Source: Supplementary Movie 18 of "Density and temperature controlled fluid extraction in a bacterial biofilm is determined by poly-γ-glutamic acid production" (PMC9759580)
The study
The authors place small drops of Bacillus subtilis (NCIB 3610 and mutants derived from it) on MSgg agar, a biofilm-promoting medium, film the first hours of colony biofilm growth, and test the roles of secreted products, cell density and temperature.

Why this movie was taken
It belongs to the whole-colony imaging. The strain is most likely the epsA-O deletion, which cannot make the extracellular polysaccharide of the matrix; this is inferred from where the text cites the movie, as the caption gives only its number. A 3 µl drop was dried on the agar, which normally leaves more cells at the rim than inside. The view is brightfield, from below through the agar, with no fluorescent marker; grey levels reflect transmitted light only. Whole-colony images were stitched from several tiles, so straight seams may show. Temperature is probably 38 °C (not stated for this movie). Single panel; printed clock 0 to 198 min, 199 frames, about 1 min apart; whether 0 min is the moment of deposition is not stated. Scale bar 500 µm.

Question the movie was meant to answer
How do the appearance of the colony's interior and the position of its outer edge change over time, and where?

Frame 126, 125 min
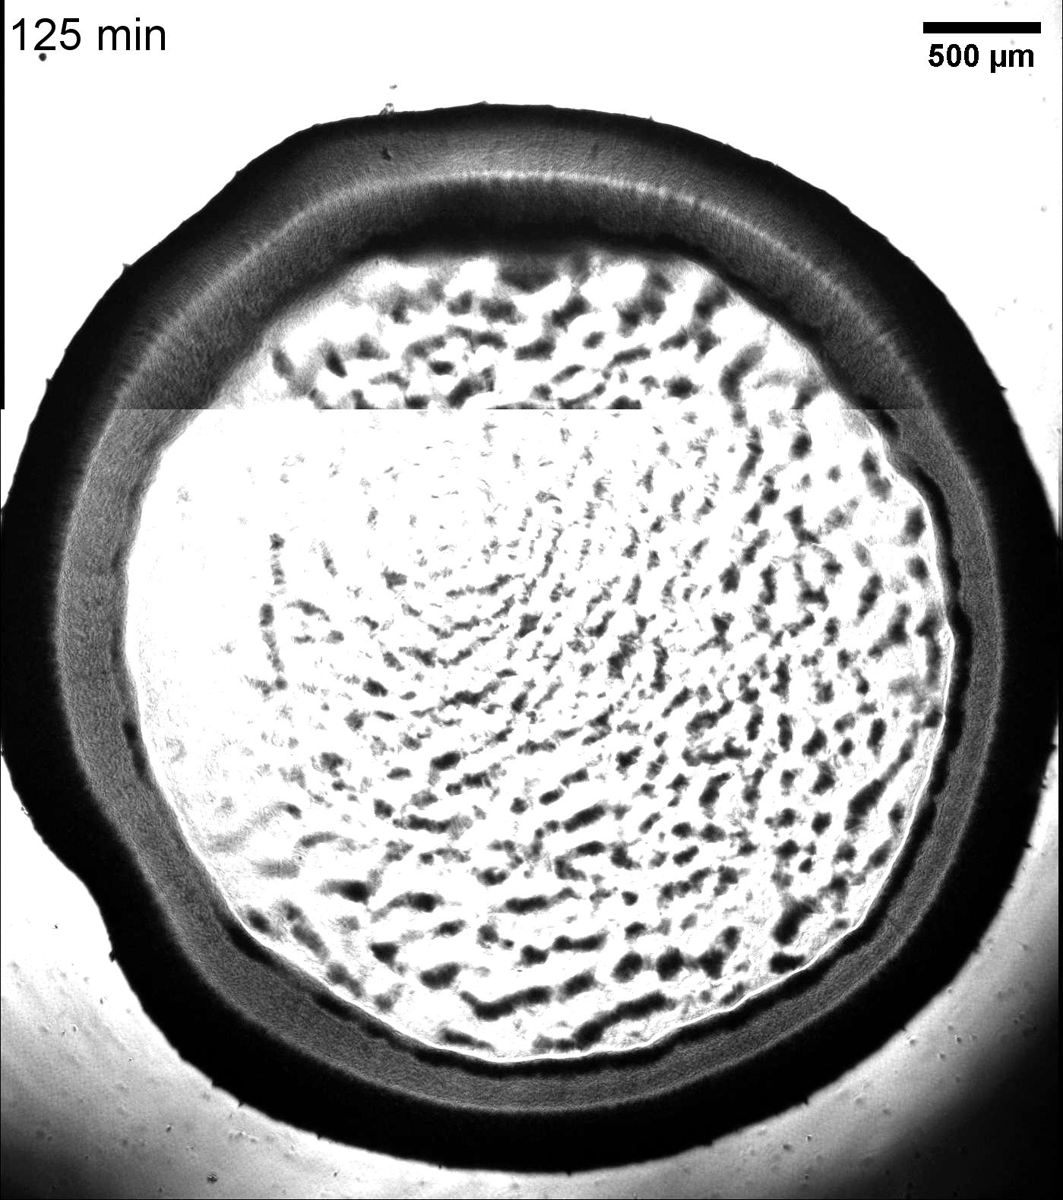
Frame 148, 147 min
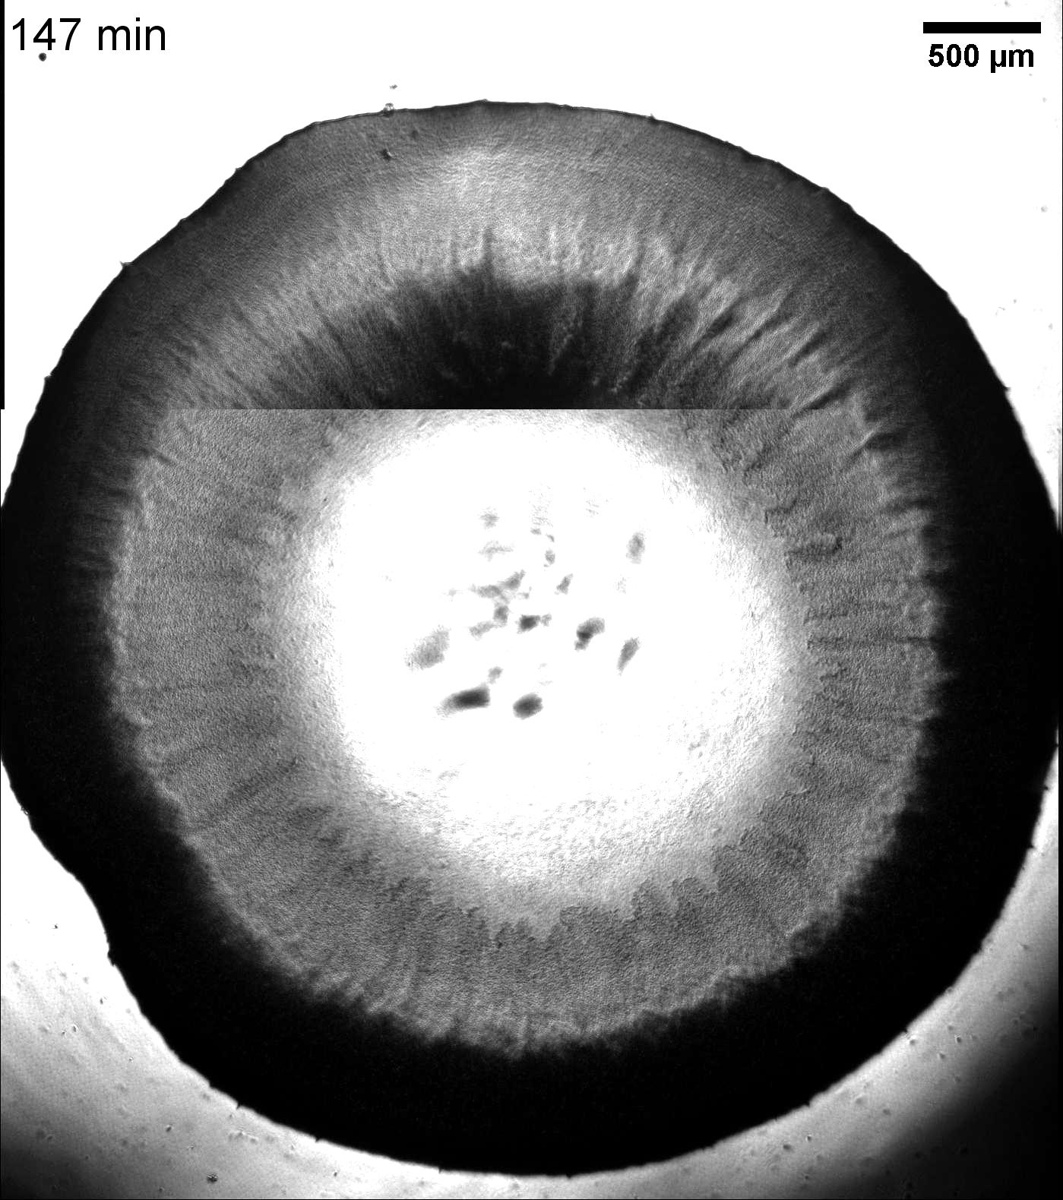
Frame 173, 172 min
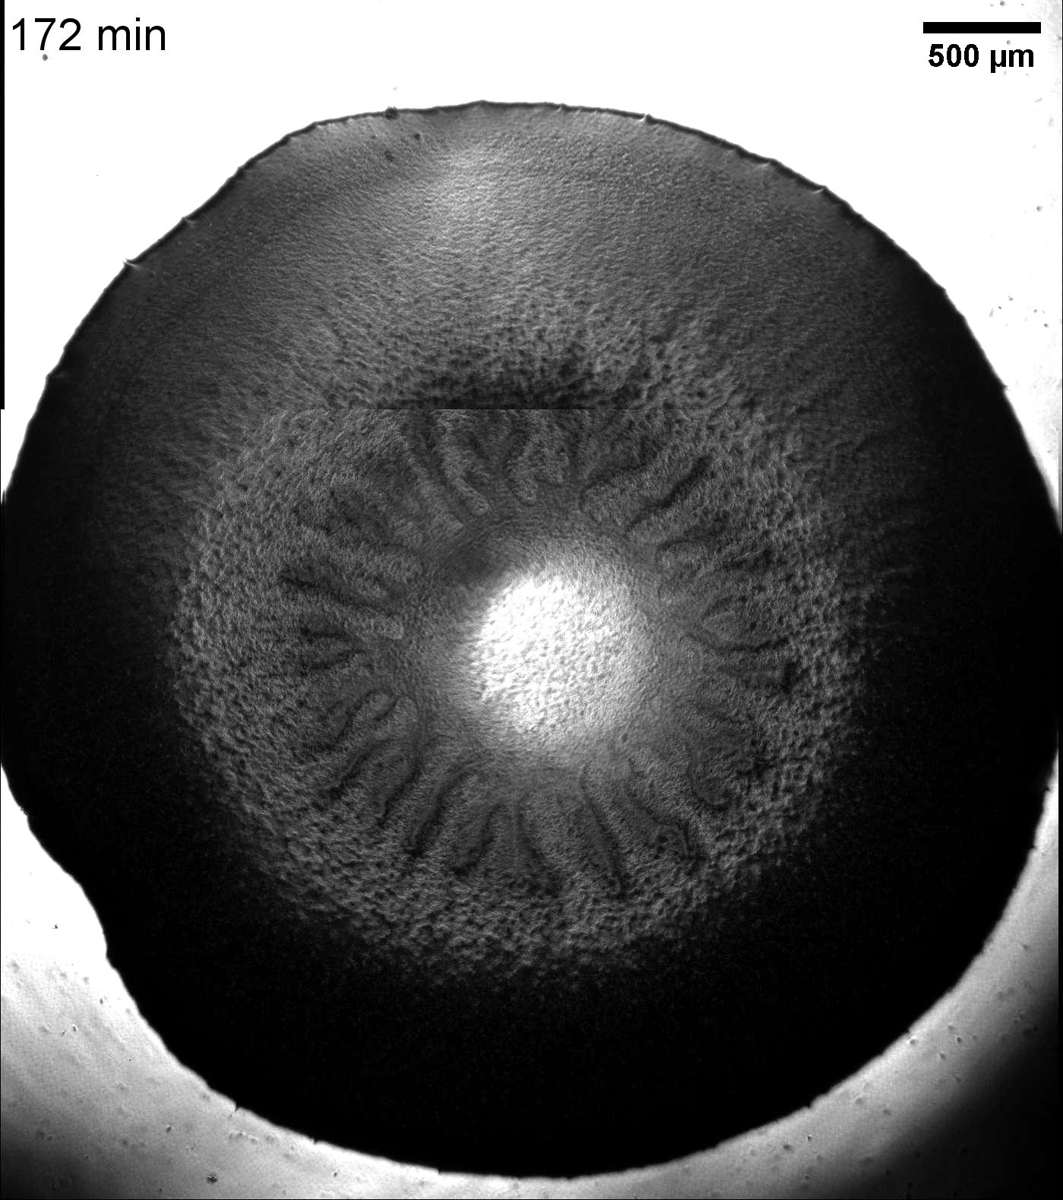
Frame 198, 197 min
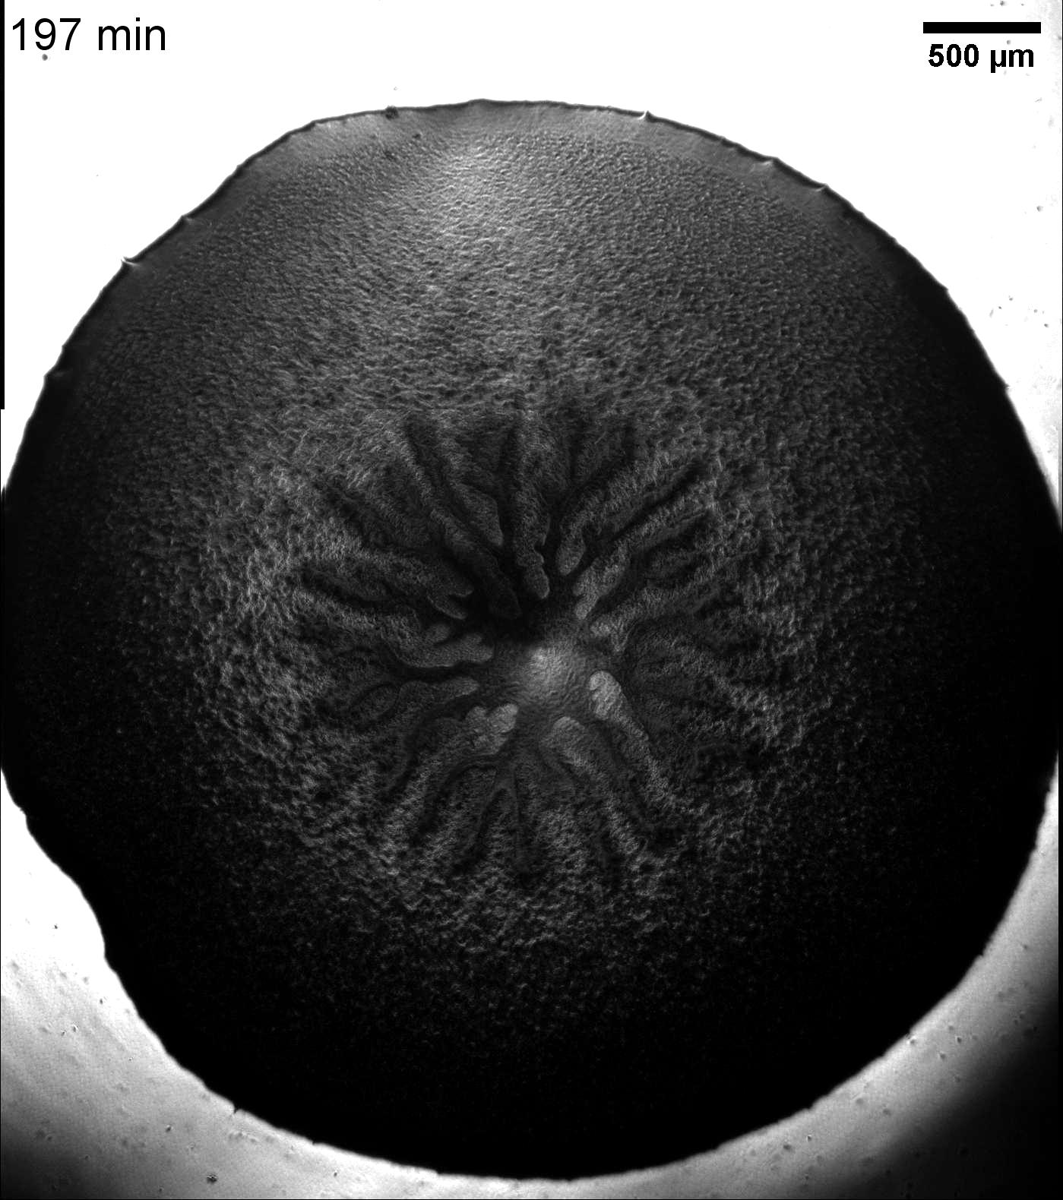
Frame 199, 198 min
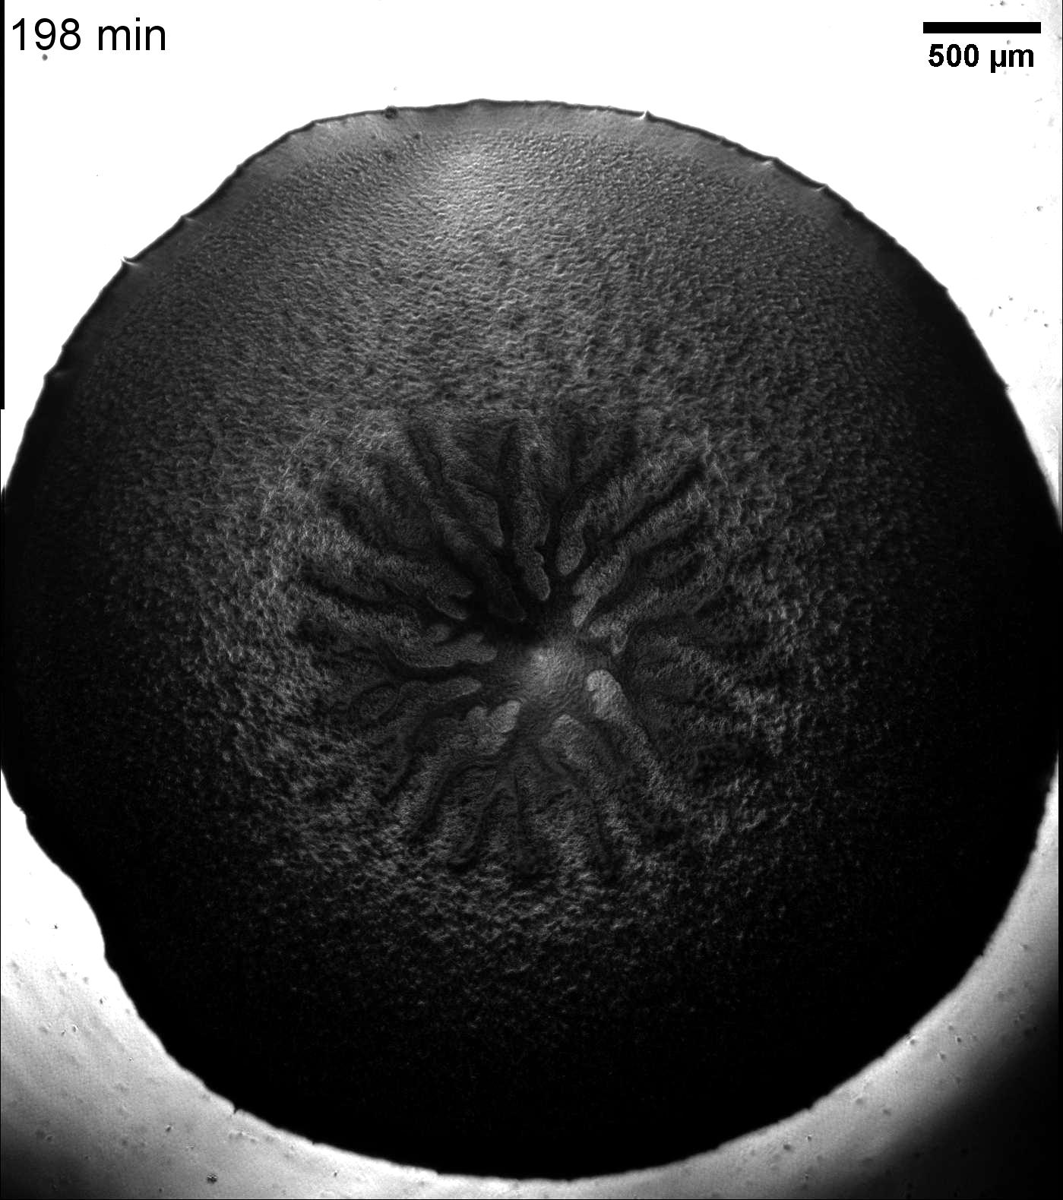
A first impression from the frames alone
Sharp lobe boundaries persist for tens of minutes although the texture beside and within them reshuffles. Seen: grainy lobes with rounded, sharply outlined tips stay recognisable from about 170 to 198 min and move slowly. The notes report that granules around them change almost completely in one minute. The zone next to the centre keeps a finer, partly tangential texture than the lobes. Established: a freely mixing swimming suspension should blur density boundaries quickly. Inference: something must maintain the boundary, such as a density-dependent change in motility, two phases (disordered motile and finer or aligned), a persistent height step, or recirculating surface-tension flow. Coexistence of states in a motile B. subtilis layer would be worth describing.

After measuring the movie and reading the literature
Churning bacterial fingers beside nearly still lanes
In one bacterial colony, probably a strain lacking its main sugary glue, the texture inside sharp-edged fingers growing towards the centre is replaced almost every minute while the dark lanes between them barely change, so the edge appears to separate a churning region from a nearly still one.

What cannot be decided comes first. One frame per minute cannot show swimming, no film height or tracer data exist here, and no non-motile version of this colony was available. One test was mixed: where fingers overtook still regions, texture memory dropped but stayed more than 0.2 lower in only 6 of 12 patches, and was higher in 2.

The first reader saw grainy lobes whose outlines outlast the grain, took both sides to be reshuffling, and asked what stops the edge from blurring. The outlines are real, but the premise about the neighbouring texture is wrong in this colony.

I measured how much fine texture survives one minute. Lobes keep little (median 0.20-0.24), the outer ring less, and the dark lanes most of it (0.73-0.76). Using only pixels away from outlines, lanes exceeded lobes in 14 of 14, 18 of 18 and 17 of 17 sectors at frames 180, 188 and 196. Not every lane patch is still: 14 of 15, 9 of 12 and 10 of 14 were above 0.5. A synthetic movie with sharp fixed outlines and fresh texture gave only 0.13 in lanes. Outlines do inflate the local map near narrow tips, but the youngest tip interiors are still low (0.20-0.40).

Edges sharpen: strong segments rose from 5 of 163 to 85 of 131, with median width falling from 31 to 13 µm, partly through selection. One lobe followed individually narrowed from 50 to 10 µm. The pattern is not fixed, however: coarse correlation falls to 0.21 at 20 min. Two tips advanced at 9-14 µm/min, while the layer ahead crept at about 1.6 µm/min.

The simplest account is a churning fluid beside a nearly still layer, so only one side mixes. That the churning is swimming is inferred from the paper's speed measurements: about 2 µm/s in fluidised epsA-O colonies and about 0.1 µm/s without motB.

Replication is partial: in one other epsA-O colony, lanes outlast lobes at 3 of 5 times and not at 2 of 5; all memory is gone after full fluidisation.

The paper already reports and outlines these fingers (Fig. 3) and suggests a fluid-air instability. Sharp boundaries between moving and still bacteria are known from UV-treated Serratia swarms. What is left as new is the contrast in turnover across the fingers in this colony. It makes fingering into a still layer worth testing, but does not establish it.

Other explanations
1. Two mixing phases held apart by density-dependent motility (leading idea of the first reader). Against: lane interiors do not reshuffle. Arrest by crowding could still explain the stillness. About 0.1 as stated.
2. Fluid-air interfacial fingering with adsorbed cells (the paper's speculation). Not excluded; a film-height step may coincide with the outline. Against it alone: textured, slowly creeping material lies ahead of the tips. About 0.35 as driver.
3. Two depths: a still bottom layer seen in lanes, with churning above or beside it. Not excluded by a single focal plane. About 0.2; it changes the geometry, not the contrast.
4. Surface ripples without cell motion. Not testable at 1 frame/min; the paper's motB PIV argues against it for fluidised regions. About 0.07.
5. Folds in a solid sheet. Against: lobe interiors lose their texture; the coarse pattern also drifts. About 0.05.
6. Artefact of outlines, contrast or saturation. Outlines do raise the local map near narrow tips, but interior-only counts and the sharp-edge synthetic control stand. About 0.03.
7. Motility arrest making the lanes. Against: the persistent area shrinks (equivalent radius 764 to 634 µm, frames 170-198), and annotated arrest comes about 380 min in the other colony. About 0.07.

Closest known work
Nearest: PMC9759580 (source, opened): same fingers with outlines plotted; it gives no activity map across them and reads the instability as fluid-air.
Nearest outside it: PMC6299137 (opened, passages): UV-paralysed domains in Serratia swarms; active-passive boundary 4-10 µm wide, nearly constant in width, moving as collective flow erodes the passive side within about a minute. Same: sharp steady boundary between moving and still cells. Differs: imposed still domain, no long radial fingers in the passages read.
PMC9200279 (opened, passages): B. subtilis swarming cells coexist with stationary aggregates with slowly moving boundaries and cell exchange; absent in a non-biofilm mutant. Differs: no invading fluid front.
PMC7963483 and PMC6533293 (abstract openings only): phase-separation-like transition in B. subtilis swarms; edge instability from growth stress.
Left as new: the lobe-lane contrast in texture turnover in this colony, with only partial support in one other.

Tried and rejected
- The first version's statement that memory is lost where a finger arrives was too simple: the drop starts before arrival, partly recovers in the local map, and lasts in 6 of 12 patches. It is narrowed accordingly.
- Annulus-wide correlation (0.54 at 1 min) mixed two populations; replaced by local maps and interior-only sector tests.
- First edge-width estimate (0.5-1.5 px) was biased by aligning columns on the steepest step; redone.
- First synthetic control had blurred outlines; repeated with sharp ones.
- Wild-type Movie 1 is persistent nearly everywhere in the colony at this scale, so it does not test lobes.
- Movies 16 and 17 were not counted separately.
- Later searches gave nothing closer.

